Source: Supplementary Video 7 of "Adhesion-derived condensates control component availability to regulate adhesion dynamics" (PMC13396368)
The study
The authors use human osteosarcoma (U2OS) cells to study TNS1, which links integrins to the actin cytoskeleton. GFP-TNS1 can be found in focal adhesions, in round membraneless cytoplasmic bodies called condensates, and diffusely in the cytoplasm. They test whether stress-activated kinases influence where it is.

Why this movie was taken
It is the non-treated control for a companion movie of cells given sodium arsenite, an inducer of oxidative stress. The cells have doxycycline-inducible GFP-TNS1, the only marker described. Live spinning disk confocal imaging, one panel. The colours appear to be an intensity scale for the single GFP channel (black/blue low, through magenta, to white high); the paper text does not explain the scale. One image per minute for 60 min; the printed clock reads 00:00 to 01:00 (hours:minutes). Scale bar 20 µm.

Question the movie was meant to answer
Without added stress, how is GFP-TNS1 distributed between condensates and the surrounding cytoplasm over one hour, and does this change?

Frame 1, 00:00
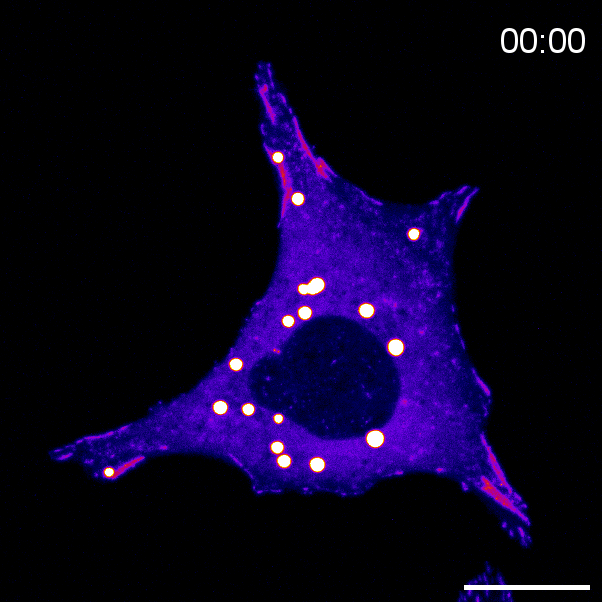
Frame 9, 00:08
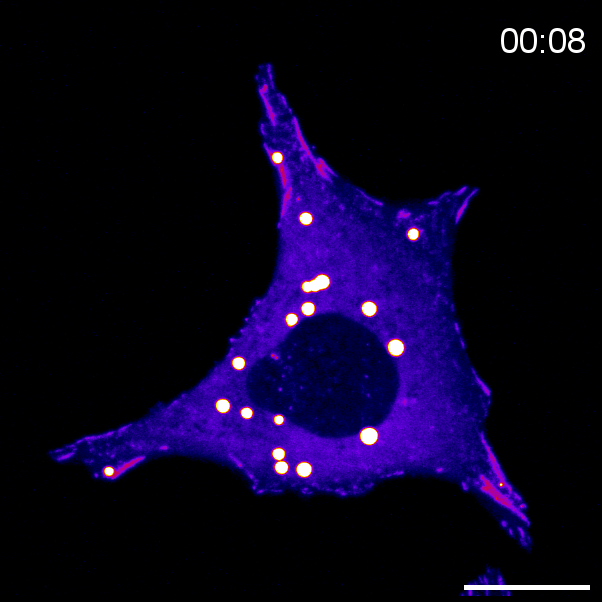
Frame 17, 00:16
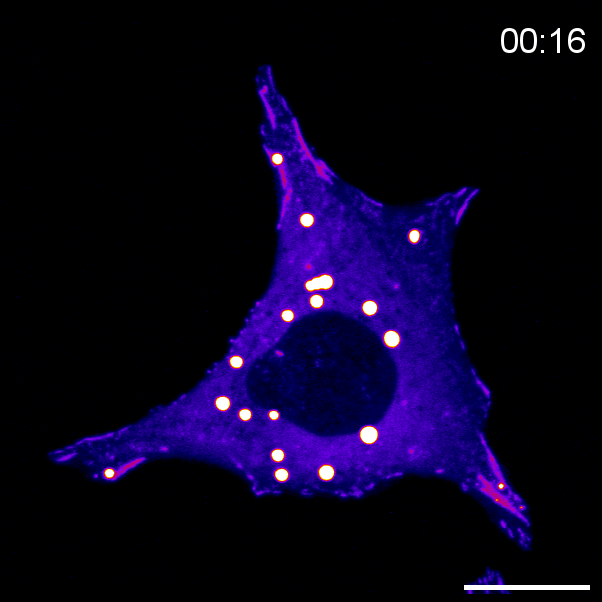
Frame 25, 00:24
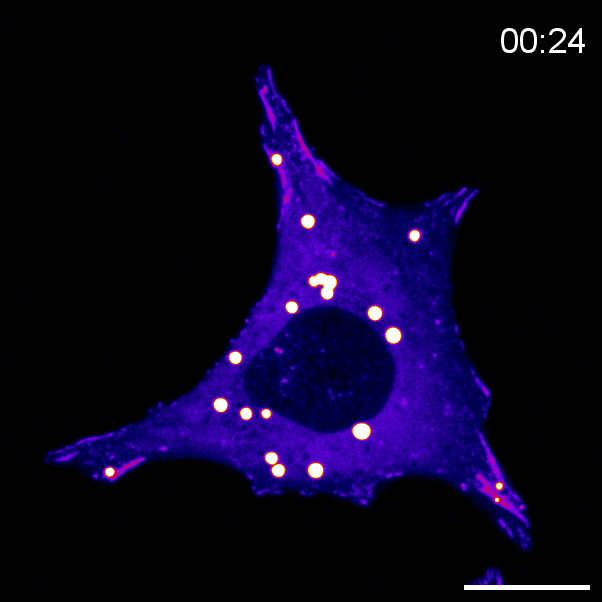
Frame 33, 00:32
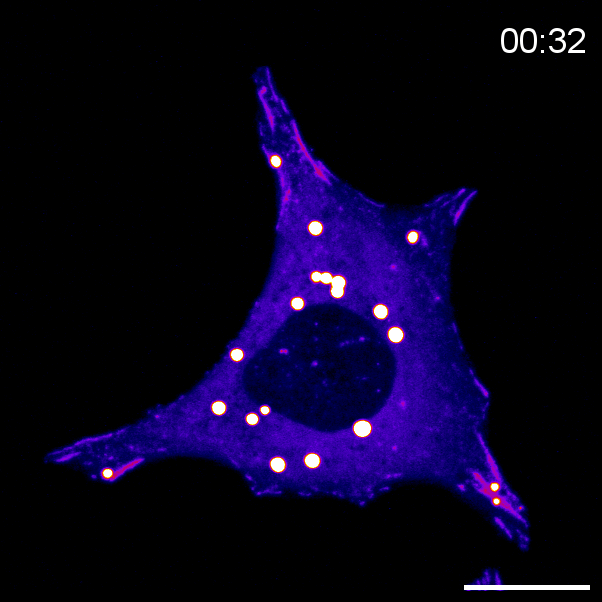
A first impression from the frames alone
A persistent two-point TNS1 structure travels several micrometres, so it is probably not a fixed adhesion. The notes group this doublet with small adhesions beneath the nucleus. It persists all hour as two points roughly 0.6-1.1 µm apart and turns from one tilt to another. By my estimate from the contact sheets it drifts about 4-5 µm up and right. The left-arm condensate and a dim point right of the nucleus barely move, so stage drift does not explain this. The nucleus also moves up but not right, so the doublet is not simply carried as a nuclear body. A focal adhesion bound to the substrate should not travel this way. Two spots with this spacing beside a nuclear notch resemble a centriole pair. A pair of TNS1-positive vesicles or tiny condensates that never grow would also fit. Identity is a guess, but the movement weakens the adhesion reading.

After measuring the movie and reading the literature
A moving pair of tensin dots by nucleus
In three of four human cells examined, two small spots of the adhesion protein tensin 1 moved together near the nucleus, for an hour in two of them, in a way that neighbouring adhesion-like dots did not and that resembles a pair of centrioles, although no centriole marker was imaged.

The decisive tests, a centriole marker, depth and a GFP-only control, cannot be run on these files, so identity stays inferred. What can be tested is the observation, and it holds.

Beside a notch in the nucleus sit two dim GFP-tensin 1 spots. After converting the colour scale back to intensity, both are found in 61 of 61 frames, well above any third dot. They stay 0.77 ± 0.12 µm apart, widening slightly, rotate, and travel about 4.5 µm with no step above 0.45 µm (rotation). My earlier spacing of 0.95 µm was a colour-scale error. Almost all the travel follows frame 18.

Edge adhesions shift at most 0.6 µm. The nucleus moves up by a similar amount but slightly left, so the pair slides over 4 µm sideways relative to it. Six neighbouring dots, probably small ventral adhesions, moved under 0.5 µm. The pair moved several times further in four of the six matching windows, but not in the two early ones. A fixed adhesion is unlikely.

Pairs occur in three of four cells with a whole nucleus in view, two of them hour-long. The inhibitor-plus-arsenite cell has a turning pair that moves 2.1 µm in 20 minutes while 25 neighbours move a median 0.22 µm; it then stays nearly still. In the upper arsenite cell a close pair splits to 2-4 µm, comes back to about 1 µm and crosses the nuclear area before being lost. The lower arsenite cell counts against the claim: its two dots meet only briefly and then part by about 6 µm.

Interphase centriole pairs, in U2OS among other cells, are reported to lie mostly within 1.5 µm and to split and rejoin. I give a centriole or pericentriolar identity about 55%, tethered small condensates 23% and vesicles 14%. The cause of any such localisation, including overexpression, is untested. BioID terms shown lack a centrosome category, and endogenous TNS1 in Fig. 2 shows no evident pair at printed size.

The paper does not appear to report it in the passages and Figs. 1-3 and 6 examined; supplementary figures were unavailable. Integrin-linked kinase is already known at adhesions and centrosomes; what would be new is tensin 1 there, which my searches did not find in print. Staining the existing endogenous mGreenLantern-TNS1 cells for centrin, in z-stacks and beside a GFP-only control, would decide.

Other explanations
1. Two tethered tiny condensates, or condensates on one moving organelle: about 23%. For: chains of touching droplets persist in this movie and spacing drifts. Against: no fusion or growth over an hour; a similar pair in 3 of 4 cells.
2. TNS1-bearing endosomes or vesicles: about 14%. For: independently wandering dots in the lower arsenite cell and a pair that separates to about 4 µm in the upper one. Against: steady pairing in 2 of 4 cells. The paper's WGA test concerned condensates, not these dots.
3. Ventral or fibrillar adhesion that slides or is replaced: about 5%. For: the doublet is as still as its neighbours in frames 1-19, and the Video 9 body is nearly still in frames 21-61. Against: in 4 of 6 windows it moves several times further than neighbouring dots; no step over 0.45 µm.
4. Intranuclear body: about 2%. Against: 4.3 µm sideways sliding relative to the nuclear outline and a start at the cytoplasmic notch.
5. Drift or file artefact: about 1%.
The GFP tag or overexpression as cause is untested under every reading.

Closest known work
Nearest for behaviour: PMC5918241 (passages opened): live centriole pairs, in U2OS among other cells, mostly under 1.5 µm apart, transiently splitting and rejoining. Same geometry and splitting; it used centrin and NEDD1, not tensin.
Nearest for the idea: PMC3549953 (passages opened): integrin-linked kinase is at both focal adhesions and centrosomes. Same kind of dual location; a different adhesion protein, with the passages read stressing mitosis.
PMC9687257 (opened by word search): TNS1 review, no match for centrosome, centriole, cilium or mitosis.
PMC12240322 (opening only): the centrosomal protein CEP290 has focal-adhesion functions.
PMC4441491 (opening only): centrosome linker; no tensin in the opening.
PMC13396368 (source): not found in the passages and figures seen.
What is left as new: tensin 1 at a centriole-like pair in interphase. Searches 16-18, 30, 31, 37 and 38 returned no paper reporting it in title or opening; they cover only the open-access subset.

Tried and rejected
Summed-RGB intensity: rejected, it hollowed bright spots and inflated the spacing to 0.95 µm; replaced by palette inversion. The first Video 9 tracks and orientation values followed or mixed in neighbouring features and are discarded. Stage drift rejected. Replacement of short-lived points rejected: no step over 0.45 µm. Carriage by the nucleus: cannot be excluded for the vertical part, rejected for the sideways part; frame-to-frame correlations with the nucleus are weak (0.23 and 0.31). Two-peak picking in Video 8 sometimes caught other dots or a condensate (upper frames 9-13, 25, 28, 30, 34, 35); those values are not used and visibility there rests on the strip.

